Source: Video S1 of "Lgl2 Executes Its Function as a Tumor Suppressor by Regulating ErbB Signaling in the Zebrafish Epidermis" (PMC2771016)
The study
The authors ask what lgl2, a gene of the epithelial cell polarity machinery, does in the epidermis of zebrafish larvae. They compare wild-type larvae with pen/lgl2 mutants, using live imaging among other methods.

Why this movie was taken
It is the wild-type recording in a set of time-lapse movies of wild-type and mutant larvae. The larva is at 5 days post fertilization and carries the transgene ΔNp63::Gal4,UAS::GFP, which the paper reports drives GFP only in basal epidermal cells. Single panel, shown in greyscale; brighter areas are taken to be GFP signal. The body region is not stated. The caption gives 90 minutes and "20×1-min interval", probably a 20× objective with one frame per minute, played at 10 frames per second. The file has 81 frames, slightly fewer than 90 minutes would give, so exact timing is unsure. No clock or scale bar is visible in the frames supplied.

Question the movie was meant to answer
What do the shapes and positions of GFP-labelled basal epidermal cells do over time in a wild-type larva?

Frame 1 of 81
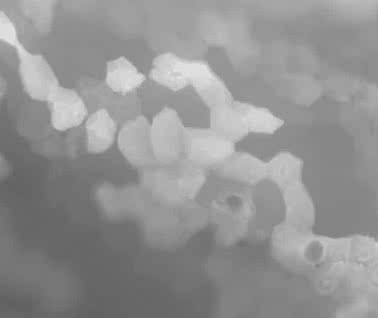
The larval epidermis at this age is a two-layered sheet: flat periderm cells face the water, and beneath them basal keratinocytes sit on a basement membrane. From other work, basal cells grip that membrane through integrin-based hemidesmosomes linked to keratin and hold their neighbours through cadherin junctions, and Lgl2 helps hemidesmosomes form. The study asks whether basal cells still keep their epithelial shape and place without Lgl2; this wild-type larva sets the baseline.

The ΔNp63 promoter drives GFP through Gal4/UAS in only some basal cells, so labelled cells form chains, clusters and singletons. The dark areas between them are probably not gaps but unlabelled basal cells completing the sheet, which lets individual outlines be read. Most sharply focused cells are compact and polygonal or rounded, with blunt corners, as expected of cells packed against neighbours. A few are drawn out, including one joined to the next by a narrow neck, and one isolated cell has a short point; neither shows by itself that a cell is migrating. The round dark spots enclosed by labelled cells could be unlabelled cells, such as ionocytes or mucous cells, or vacuoles. Blurred cells probably lie at other depths on the curved body. Whether these outlines hold or shift needs later frames.

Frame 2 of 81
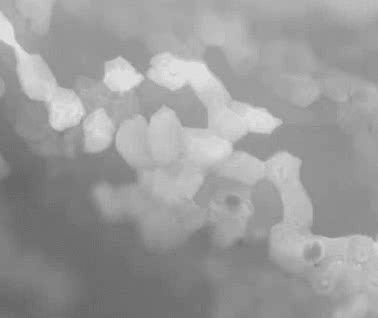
The basal cells hold their shapes and their places relative to one another over this interval, probably about a minute. All the sharply focused cells, including those in separate clusters, shift in the same direction by nearly the same amount, less than a tenth of a cell width, so the larva or its mount probably moved a little; no cell is seen crawling past another. The narrow neck between the two chained cells neither thins nor breaks, and the isolated cell's short side point neither extends nor retracts, which weakens the idea that either is an active protrusion.

In other work, isolated fish keratocytes crawl at roughly 6-10 µm per minute in culture (PMC3086868), probably a good part of a cell length, so fast migration of that kind would probably already show. Stable outlines fit cells held by their neighbours and the basement membrane, but one interval cannot exclude slow movement. The cells look brighter and more textured, but the unlabelled background brightens with them, so this is an exposure or encoding difference rather than more GFP.

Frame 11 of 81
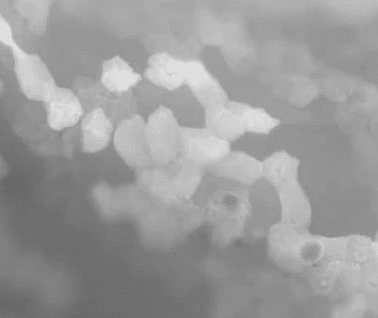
The basal cells are still holding a stable sheet after what is probably nine or ten minutes. Corners, blunt tips and cell-to-cell contacts persist, and the labelled cells all drift together by a small fraction of a cell width, as expected if the larva or mount moved. The drift comes only in the last few frames; the first several are almost identical, probably because the file nearly repeats one picture there, so the interval holds fewer independent views than its frame count suggests. No cell changes neighbours, and the dark, probably unlabelled areas between them keep their angular outlines. The chained cells' neck and the isolated cell's side point also persist, so both now look more like set shapes than protrusions. Even a cell crawling at about 1 µm per minute would probably have shifted noticeably against its neighbours by now, if the frames are spaced as the caption says. Intact junctions and basement-membrane attachment would explain this, though neither is labelled.

The one local difference is the dark spot within the large cluster, which becomes more evenly dark without clearly changing in area. A non-GFP cell or vacuole may be changing there, but a small focus or encoding change could do the same.

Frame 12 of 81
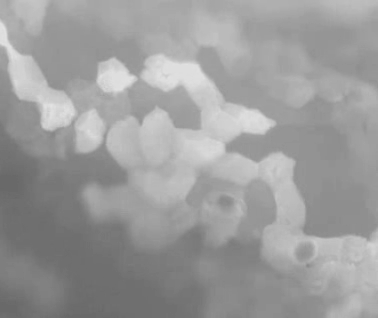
The basal sheet keeps its cell arrangement through a larger displacement, probably within one minute. Labelled cells all move the same way but not by the same amount: the shift is smallest toward the upper right of the field and grows toward the lower left, where the defocused cells move most. A gradient that crosses separate clusters fits the curved body rolling or tilting slightly beneath the objective better than individual crawling. Slight bending or stretching of the skin could contribute.

Contacts within the clusters persist, and the chained cells' neck and the isolated cell's point remain. Spacing between some separate cells changes slightly, as the gradient predicts, so it need not mean migration. Basal cells probably ride with their basement membrane and neighbours, although their adhesions are not labelled.

The round dark spot in the large cluster travels with its surrounding cells and does not clearly enlarge further, so there is no sign here of continuing expansion.

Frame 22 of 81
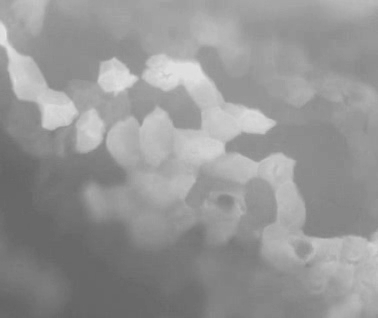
The basal cells keep the same neighbours and nearly the same outlines over what is probably another ten minutes, with the earlier tilting motion largely settled. The chained cells' neck persists, as do the isolated cell's side point and the contacts around the dark, probably unlabelled area within the upper cluster. Nothing suggests a cell detaching or advancing. The main edge change is on the isolated cell: a faint stub on its lower edge, already dimly visible, becomes a crisp, short spike by about a third to halfway through and stays the same length. It could be a small protrusion or a corner coming into focus. The lower chained cell's free corner also sharpens without extending; borders and surface texture become crisper elsewhere too, so focus could account for both. A dark dot lies over the lower chained cell for a frame or so and leaves its outline unchanged.

The round dark spot in the large cluster behaves differently: it narrows, becomes oval and partly widens, then ends smaller and irregular. This back-and-forth argues against steady expansion. A GFP-negative cell or vacuole might be changing shape, or different depths of it may be coming into focus. The labelled cells around it stay in place, so any change is local and does not rearrange the sheet.

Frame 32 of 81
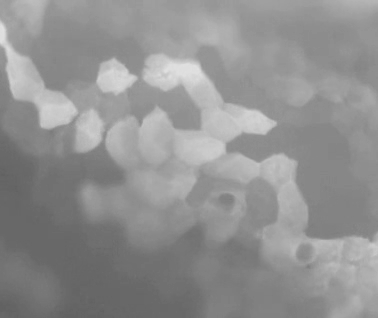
The basal cells keep their neighbours and overall shapes for probably another ten minutes, so the sheet still behaves as an anchored epithelium. The chained cells stay joined at their neck, and the isolated cell's side point neither advances nor withdraws. The sheet is not motionless: in the first half, the upper cluster and isolated cell jump a small fraction of a cell width for a single frame while the chain and the lower-right cluster barely follow, and all then go back. Near the end, cells on the left shift slightly outward while the arc and the lower-right cluster shift the opposite way. Contacts within the clusters persist and the first movement reverses within about a minute, so slight skin stretch or a change in the tilt of the curved body explains this better than crawling. The isolated cell's small lower spike becomes shorter and blunter, then shows again as a broader tip, with no advance of the cell.

The dark spot in the lower-right cluster regains a round outline, most of it before the late shift, while its labelled neighbours stay put. That tips the balance slightly toward a real shape change in a GFP-negative cell or vacuole, though refocusing remains possible. The other enclosed dark spot ends with a more continuous labelled rim; crisper texture elsewhere in the last frame makes focus a likely contributor.

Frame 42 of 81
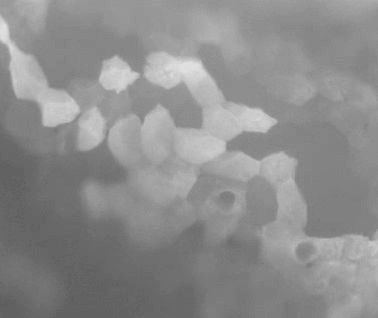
The basal cells keep their neighbours through probably another ten minutes, and the sheet recovers from its last small deformation. Mostly within the first two frames the chained cells on the left move back inward while the lower-right cluster moves back the opposite way by about the same amount, so the spacing between them returns to what it was. The upper cluster and the isolated cell move with the chain, go slightly further and then swing back within about three minutes. Such quick, reversible movements fit skin relaxing after slight stretch, or the body tilting back, rather than crawling.

The isolated cell's lower spike, present before but blunt at the start of this interval, becomes narrower and sharper by about the middle and then persists without clearly lengthening. Its older side point stays put, and its body does not advance. The cell may be remodelling a small protrusion or a corner against its neighbour, although focus could contribute. Stable attachment therefore need not mean a motionless cell edge.

Both round dark spots remain, with only slight outline changes, so neither shows continuing expansion.

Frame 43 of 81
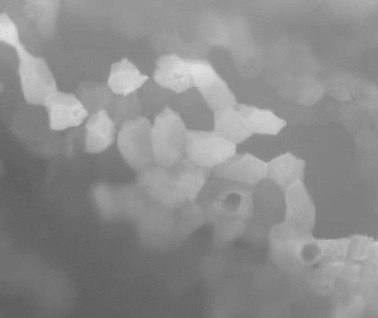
The basal sheet is carried sideways in one quick step, probably within a minute, without its cells changing neighbours. Labelled cells all move the same way, but those in the upper cluster travel about twice as far, and those in the chain about one and a half times as far, as cells around the dark spot in the lower-right cluster. Such an uneven shift across separate clusters fits the body rolling or the skin stretching slightly, and is hard to explain by crawling. Contacts within clusters hold, and the chained cells' neck stays intact while more of the upper cell comes into view.

The isolated cell's tiny lower point becomes shorter and blunter, although its side point remains. It may be a small protrusion withdrawing, but a tilt or focus change is equally possible because surface detail changes elsewhere: a faint ring appears near the lower chained cell's free corner. The smaller enclosed dark spot also looks slanted and partly shaded, so its altered outline is weak evidence for a shape change.

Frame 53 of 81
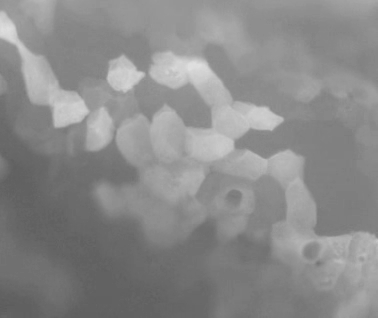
The basal sheet keeps its neighbours while undergoing another small, partly reversible deformation. Cells of the upper cluster and the isolated cell first shift sideways, the left-hand chain barely following. Then, probably within two minutes around the middle of the interval, all move back, the chain furthest. The chain ends nearer the isolated cell by a fraction of a cell width, but its neck and contacts hold, so skin strain or body tilt remains likelier than crawling.

The faint ring in the lower chained cell lasts a few frames and then is gone, before the larger return movement. It could be a short-lived vacuole or an overlying feature, or may simply have left focus. The isolated cell's tiny lower point sharpens again, then blunts without net advance, so it looks more like local edge fluctuation than the start of migration.

The smaller enclosed dark spot ends rounder with a crisper rim, which supports tilt or focus, rather than lasting shape change, as the cause of its earlier slanted look.

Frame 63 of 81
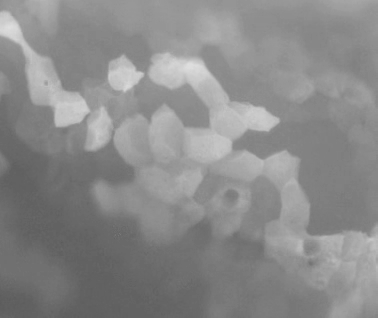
The basal sheet keeps its neighbours while another small deformation shortens it lengthwise. All labelled cells first shift together, then largely return. In one quick step, probably within a minute late in the interval, the left-hand chain moves inward as the arc and the lower-right cluster move the opposite way. The chain's free corner closes most of the gap to the labelled cell beside it, and that cell becomes narrower and more curved over the same few minutes, its middle losing close to a fifth of its width. Contacts and the chain's neck hold, so slight skin compression or body tilt, squeezing the cell or turning it partly edge-on, fits better than crawling.

The larger dark spot changes in the same step: it becomes smaller and loses its crisp rim, a labelled band beside it brightens, and a tiny dark spot once diagonal to it now lies directly beneath. Tilt between structures at different depths could produce this, although a GFP-negative cell or vacuole shifting locally remains possible.

A small dark dot appears over the upper chain cell near the end, and similar marks show briefly over other cells, including the narrowed one. Such fleeting marks could be small vacuoles or particles passing over the skin; the latter would also explain the earlier faint ring. The narrowed cell stays narrow after its mark fades, so the mark need not be the cause.

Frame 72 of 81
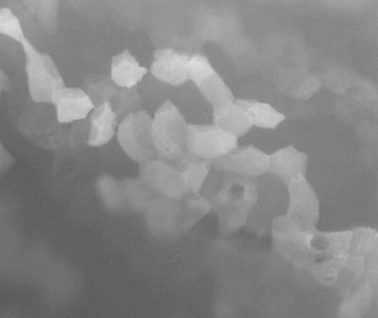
The basal sheet now lengthens again on its lower-right side, undoing part of its last compression, while its cells keep their neighbours. The left-hand chain edges inward first, and about halfway through all cells shift together by a small amount. The arc and lower-right cluster then move outward in two quick steps near the end, the larger in the last minute, travelling about three times as far along the sheet as the chain overall. The upper cluster moves only about as far as the chain, so the shortened gap between those two does not reopen. Contacts and the chain's neck survive this shortening and re-lengthening, as expected if cells ride on a slightly elastic skin or a tilting body. The cell beside the chain also stays narrow. The dark, probably unlabelled area inside the lower-right arc may widen a little, so unlabelled cells probably share the strain.

The tiny dark spot beneath the larger one ends broader and slit-like, which could be a GFP-negative structure opening or tilting into focus. The dot over the upper chain cell is soon gone, and brief marks appear over other cells, including a faint ring late on. Their wandering favours particles passing over the skin, though short-lived vacuoles remain possible.

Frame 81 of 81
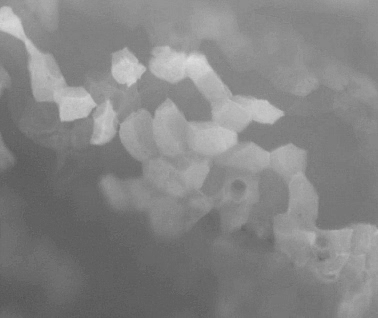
The basal cells finish the recording with the same neighbours and mostly the same outlines, so across roughly 80 minutes this wild-type patch behaves as an anchored sheet. The left-hand chain moves slightly inward in one step at the start of the interval and then stays put; the upper cluster and isolated cell shift slightly the other way a few minutes later. The neck and contacts hold, so tilt or skin strain again explains this better than crawling. The chain nevertheless ends nearer the upper cluster than it began the movie, by roughly a quarter to a third of a cell width, and the cell beside it keeps its narrowed, curved form. The isolated cell's lower point sharpens once more without advance, supporting local edge fluctuation.

In the lower-right cluster, the larger dark spot shrinks and fades further while the slit beneath it becomes rounder. GFP-negative structures may be changing shape there, but cell borders also become crisper, so refocusing may contribute. The brief dots over the middle cells vanish within a few frames, without altering outlines.

Firm hold by junctions and hemidesmosomes probably underlies this stability, but neither is labelled, and only mutant movies can test Lgl2's role.

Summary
Basal keratinocytes form the lower layer of the two-layered larval epidermis. Known anchors, hemidesmosomes on the basement membrane and cadherin junctions between neighbours, probably keep them in place here, but neither is labelled. GFP marks only some basal cells, so their outlines show against probably unlabelled neighbours.

Over roughly 80 minutes (81 frames at probably one per minute, though frames 2-8 are almost identical), the clearly visible labelled cells keep their neighbours. None visibly crawls away, detaches or divides, and the narrow neck in the left-hand chain never breaks. The main motion is of the tissue: separate clusters shift together but unequally, in quick steps, the largest at frames 12 and 43, with smaller ones in between and more frequent ones later. Stretch between clusters near frame 31 reverses within about three minutes. Shortening at frame 61 is largely undone by frame 72 in the lower-right part, but the left-hand chain stays about a quarter to a third of a cell width nearer the upper cluster than at the start. Elastic skin or a tilting body would explain both. Local changes are small: the isolated cell's lower point, faint at first, is distinct by about frame 17 and then blunts and sharpens repeatedly; the cell beside the chain narrows around frame 61; and round dark spots among labelled cells vary in outline.

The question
In this wild-type larva, labelled basal cells keep compact, mostly polygonal shapes and nearly fixed positions relative to their neighbours. Frames 1 and 81 show the same chain, arc and isolated cell, and frames 12, 43, 53 and 61 show the arrangement surviving displacement. Only small edge changes and one modest narrowing occur, and no protrusion leads to advance.

The movie answers this clearly for the sharply focused cells, where movement of even half a cell width past neighbours should show. It answers only partly for the epidermis as a whole: many cells are blurred, it is one patch of one larva, and slower movement could be missed. It cannot by itself show what Lgl2 does; in the paper's mutant recordings labelled cells visibly change shape and move past neighbours, while its second wild-type recording is as quiet as this one.

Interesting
1. Round dark spots persist among labelled cells, and one pair changes markedly, mostly in the step at frame 61 and further by frame 81. They could be GFP-negative ionocytes or mucous cells, or vacuoles. I am confident they are present, but unsure whether their shape changes are real, because this one came with tissue compression or tilt. Confocal stacks with membrane, ionocyte and mucous-cell markers would tell.

2. The isolated cell's lower point fluctuates without advance (distinct at frames 17-22, blunt at 26-28, sharp at 39-42 and 44-51, blunt at 53, sharp at 81). Anchored basal cells may keep testing their borders. Confidence is low to moderate, because focus also changes. Mosaic membrane and F-actin reporters, imaged in depth every few seconds, would distinguish protrusion from refocusing.

3. The cell beside the chain's lower end loses nearly a fifth of its width between frames 58 and 63 and stays narrow, as the gap to the chain nearly closes. Because this comes with the quick compression step, squeezing of the cell or a turn toward edge-on view is likelier than slow reshaping, although the lack of recovery leaves real remodelling open. Confidence is low to moderate. Three-dimensional imaging with all basal membranes labelled, measuring cell area and volume, would test it.

